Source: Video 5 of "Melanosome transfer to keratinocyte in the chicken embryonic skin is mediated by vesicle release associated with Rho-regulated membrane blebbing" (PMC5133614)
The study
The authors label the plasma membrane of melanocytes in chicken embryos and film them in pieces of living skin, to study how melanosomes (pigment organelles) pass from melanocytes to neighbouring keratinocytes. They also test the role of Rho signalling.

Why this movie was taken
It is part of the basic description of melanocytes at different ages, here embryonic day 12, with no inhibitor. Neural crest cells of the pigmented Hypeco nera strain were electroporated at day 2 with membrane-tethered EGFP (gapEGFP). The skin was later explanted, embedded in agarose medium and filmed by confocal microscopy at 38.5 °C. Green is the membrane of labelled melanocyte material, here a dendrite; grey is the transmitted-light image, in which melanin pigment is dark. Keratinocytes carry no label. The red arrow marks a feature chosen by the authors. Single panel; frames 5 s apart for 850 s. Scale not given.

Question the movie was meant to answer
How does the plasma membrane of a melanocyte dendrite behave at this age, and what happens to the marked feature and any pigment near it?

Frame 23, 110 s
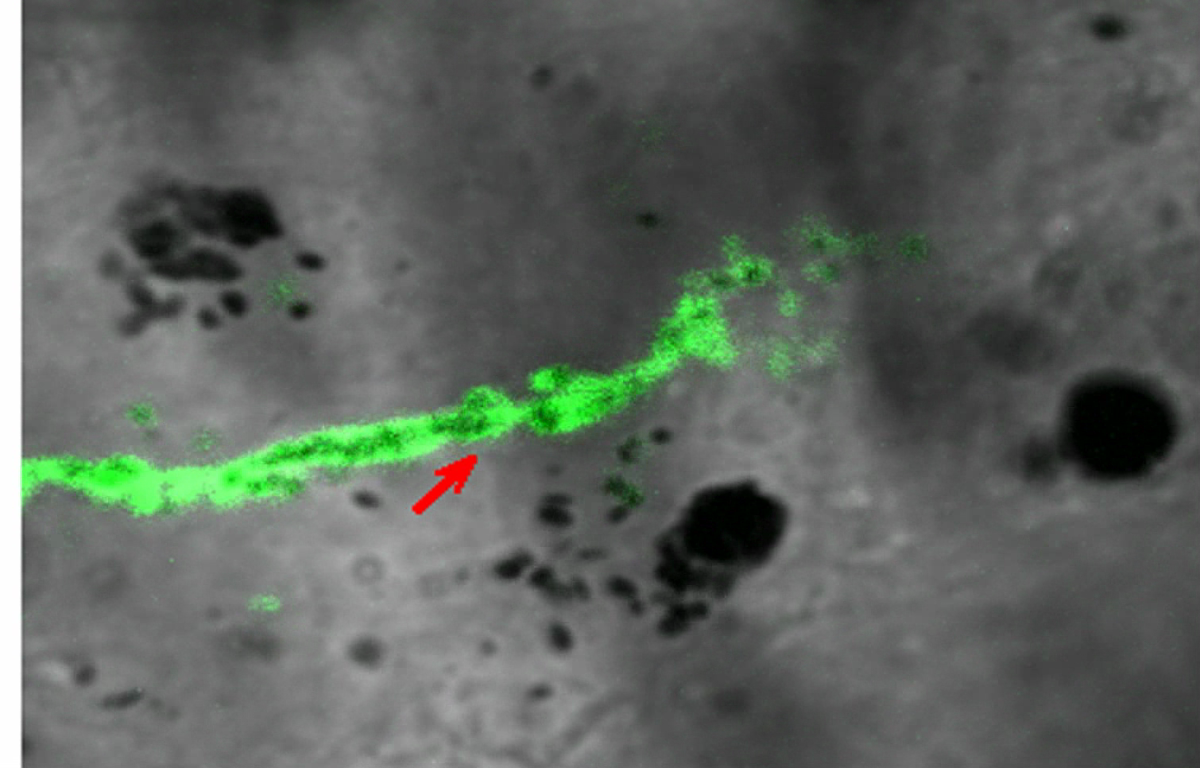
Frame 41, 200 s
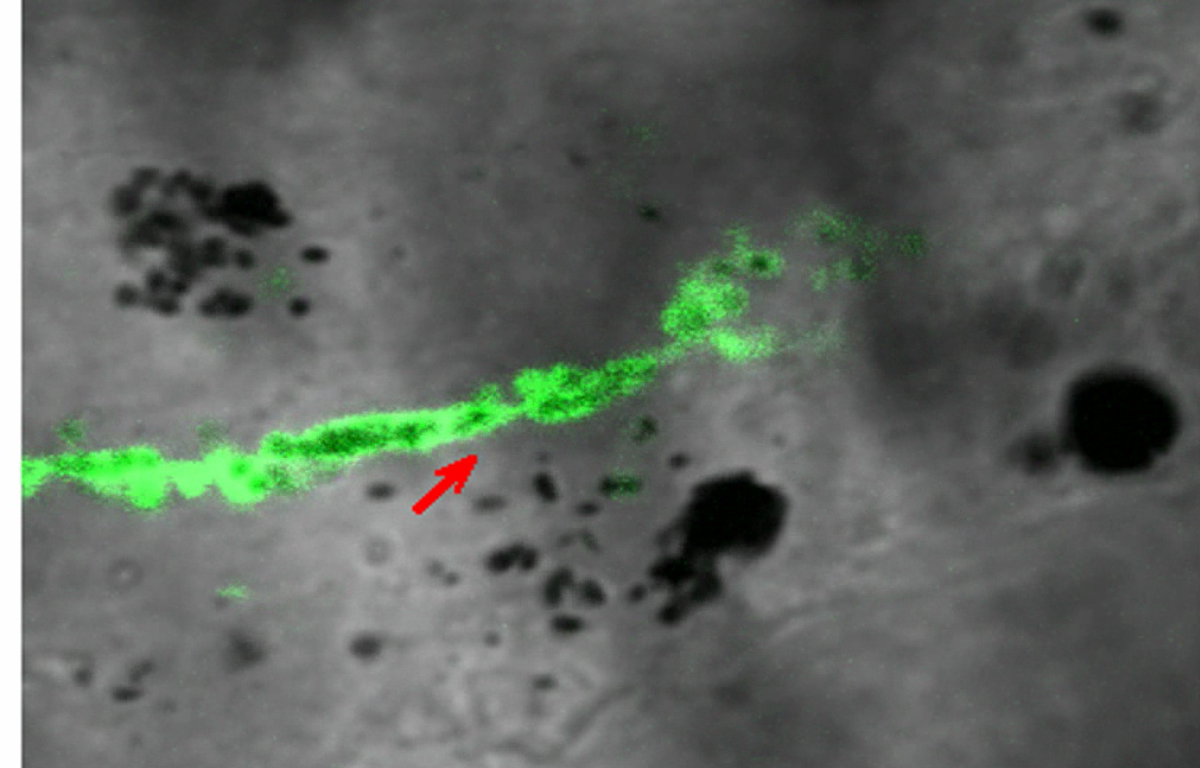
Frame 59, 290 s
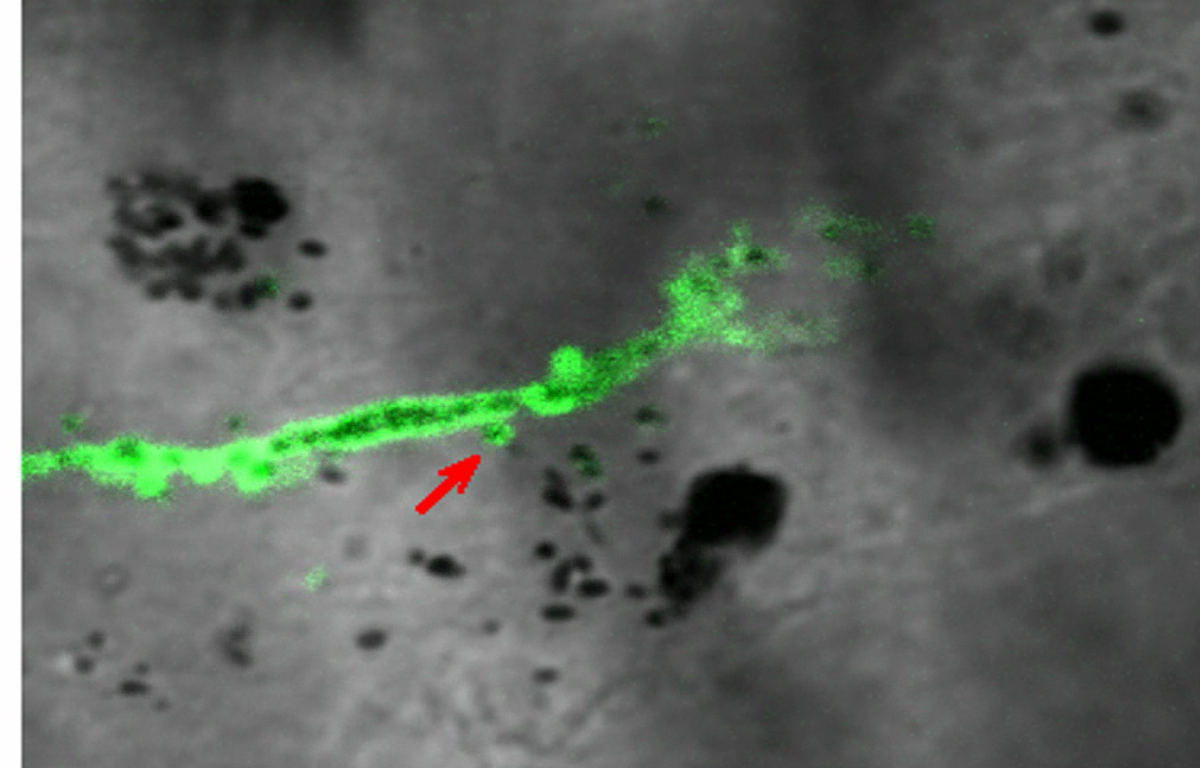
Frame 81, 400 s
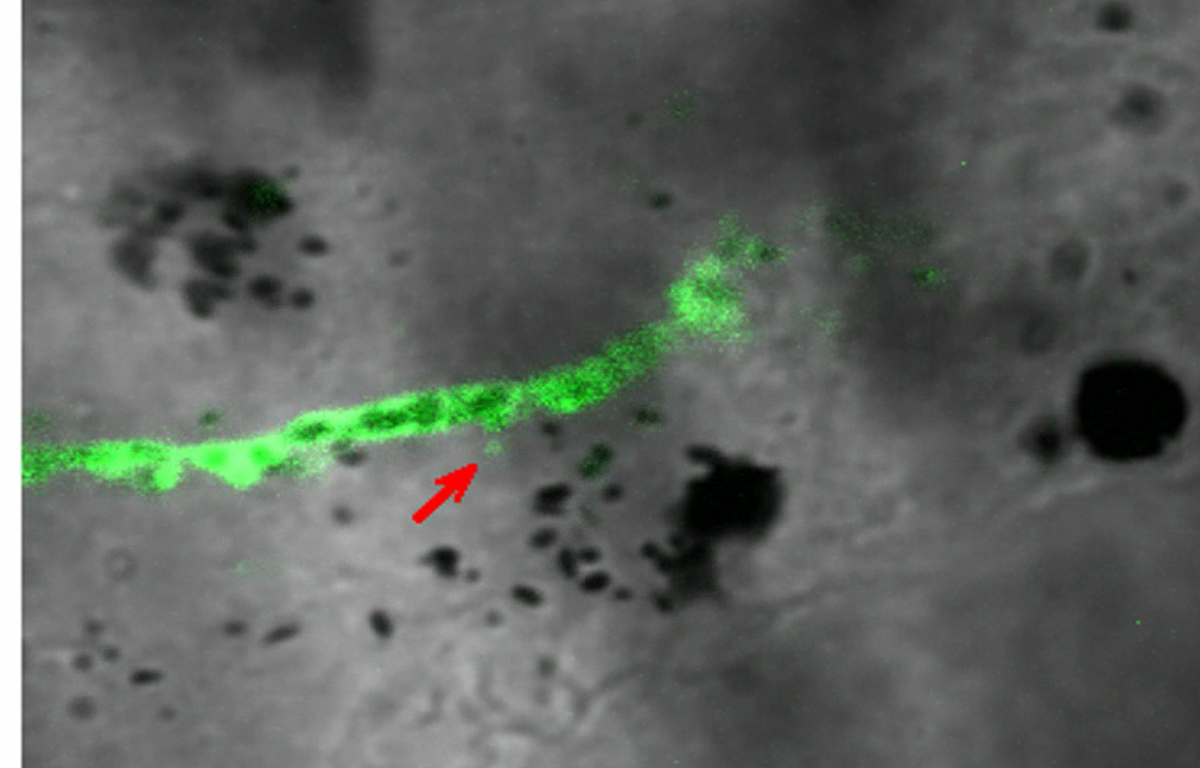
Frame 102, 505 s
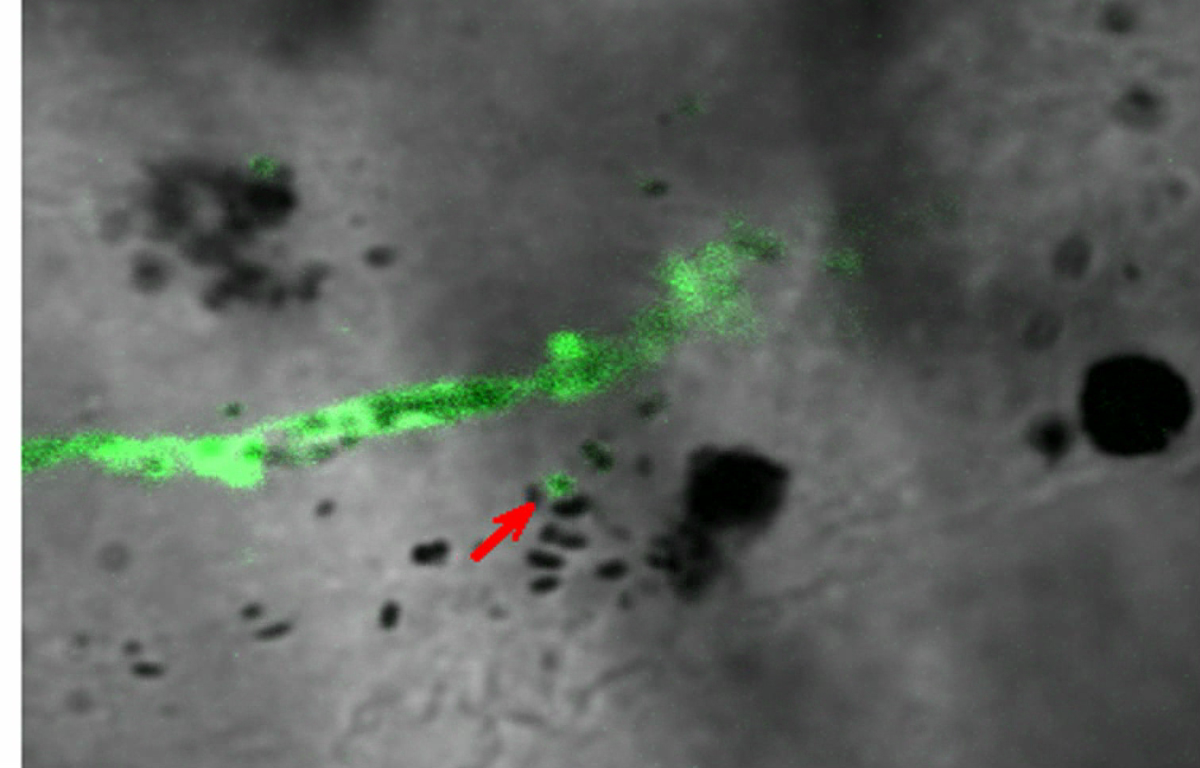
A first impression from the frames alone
A melanosome enters a bud, is withdrawn, and is shed only on a later attempt. Seen: the first bud takes in a dark granule by 110 s and returns it by 200 s. The second bud holds a granule from about 240 to 375 s and withdraws it by 380 s. A tag of membrane stays outside, and a granule re-emerges into it at 425 s and leaves as a labelled packet by 440 s. Inference: loading and scission are separate steps, and the bud neck stays open wide enough for a melanosome until late. The leftover tag may act as a ready exit, so the final attempt takes seconds rather than minutes. Whether the same granule returns is not proven.

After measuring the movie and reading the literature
A pigment granule retreats before one is shed
At one spot on one pigment cell in living chick skin, a pigment granule moved into a membrane bud and drew back towards the cell, leaving an almost clear tip of membrane, and within a minute a granule came out at the same spot and was pinched off.

What cannot be tested comes first: there are no z-stacks, no melanosome marker and no view of the bud neck, and no other displayed movie of the paper has a pigment image. Everything below is one site on one dendrite.

A melanocyte in this tissue hands on pigment by pinching off small membrane blebs, some with a melanosome inside. The first reader claimed that a granule enters a bud and comes back before a later attempt succeeds. I separated pigment (red and blue channels) from membrane (green excess) and followed both. Of 3 entries at the marked site, 2 returned and 1 was released.

The first bud, on the upper side, contains a dark spot from about 100 to 195 s, with a dip at 120-130 s; the spot joins the shaft pigment at 200-205 s and the bud flattens. Ordinary bleb retraction would explain it. The second bud, on the lower side, forms by 240 s, is only partly dark at first, and holds a discrete granule from 270-275 s to 375 s, not from 240 s as stated. Between 375 and 380 s the pigment front moves inward about 0.8 µm, while the membrane tip returns only to its earlier position. The tip left behind is green but nearly clear: 0.04-0.19, against 0.87-1.15 when loaded. A nearby unlabelled melanosome reads 0.60-0.68 and a green bleb with no visible granule 0.17-0.21.

"Withdrawn" needs limits. The pigment first sits as a lobe at the bud base, then merges with shaft pigment at 400-415 s. A granule emerges at 420-425 s and is outside in a green packet by 440 s. Whether it is the same granule is about even: it is paler than the granule of bud 2 (182-186 against 229-277). The tip also dims and looks detached at 390-405 s, so movement in depth remains the main rival.

Reversible loading before scission is my best account, at about 70%. That the neck stays open, and that the tip speeds the last exit, are inferences; the second rests on one event.

The paper's Fig 3a shows only 425-445 s after frame 0, and its text and supplement do not describe reversal. The nearest published case is melanosomes moving back in retracting human filopodia, with a second transfer from the same filopodium. What is left as new is one bleb in skin that lost its pigment before its membrane tip.

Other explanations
1. Bud or granule moved in depth, not withdrawn. For: single plane; tip dims from 101 to 34 in green and looks detached, then rejoins. Against: pigment shows at once as a lobe at the bud base. About 25%.
2. Dark centre made by the colour merge or compression of a green ring. Against: the whole disk is dark, R and B agree, clear tip and clear bleb are not similarly dark. Below 3%.
3. Granule belongs to another cell above or below. Against: stays centred in the green bud for 100 s and moves with it. Below 5%.
4. A different granule is finally shed. Supported by the density drop, though focus could also cause it. About 50%; it does not remove the retreat.
5. Ordinary bleb retraction carrying whatever is inside. Probably enough for bud 1; does not by itself explain the clear tip at bud 2.

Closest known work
Nearest: PMC3425493 (opened at passages). Human melanocyte-keratinocyte co-culture: after one melanosome is transferred, remaining melanosomes in retracting filopodia appear to move back to the cell body, and the same filopodium later transfers a second melanosome. Same: return and later transfer at one protrusion. Different: filopodia in culture over some hundreds of minutes. Left as new: return of pigment from a bleb in chick skin over seconds, with a nearly clear membrane tip left out, 1 event.
PMC5133614 (opened): same movie; encapsulation then pinching off; no reversal described.
PMC7461560 (opened at passages): human dendrites produce large melanosome clusters (4.7 µm); no cargo return in the passages.
PMC10379423 (opened at passages): 2023 review of transfer models; no reversible loading in the passages.
PMC4632591 (abstract only): model of bleb retraction; no cargo.

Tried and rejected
Colour-merge artefact: rejected by clear tip and clear bleb. Drift or spliced frames: rejected. One granule followed through both buds: a pale granule lies in the shaft from 210 s, after bud 1 empties, with similar density (133-165 against 127-156), where bud 2 then forms; unproven, because spots merge at 200-205 s and bud 2 later reads 229-277. Discarded: release readings at frames 92-93 (0.05, -0.08), where manual coordinates missed the packet; fixed-offset readings of 0.70-1.04 at 390-405 s, because the traced membrane front had dropped to 434-436 and the disk sat on the lobe. Left shaft: seen only in a sparse montage, not scored bud by bud. Other movies: no pigment image in those displayed.

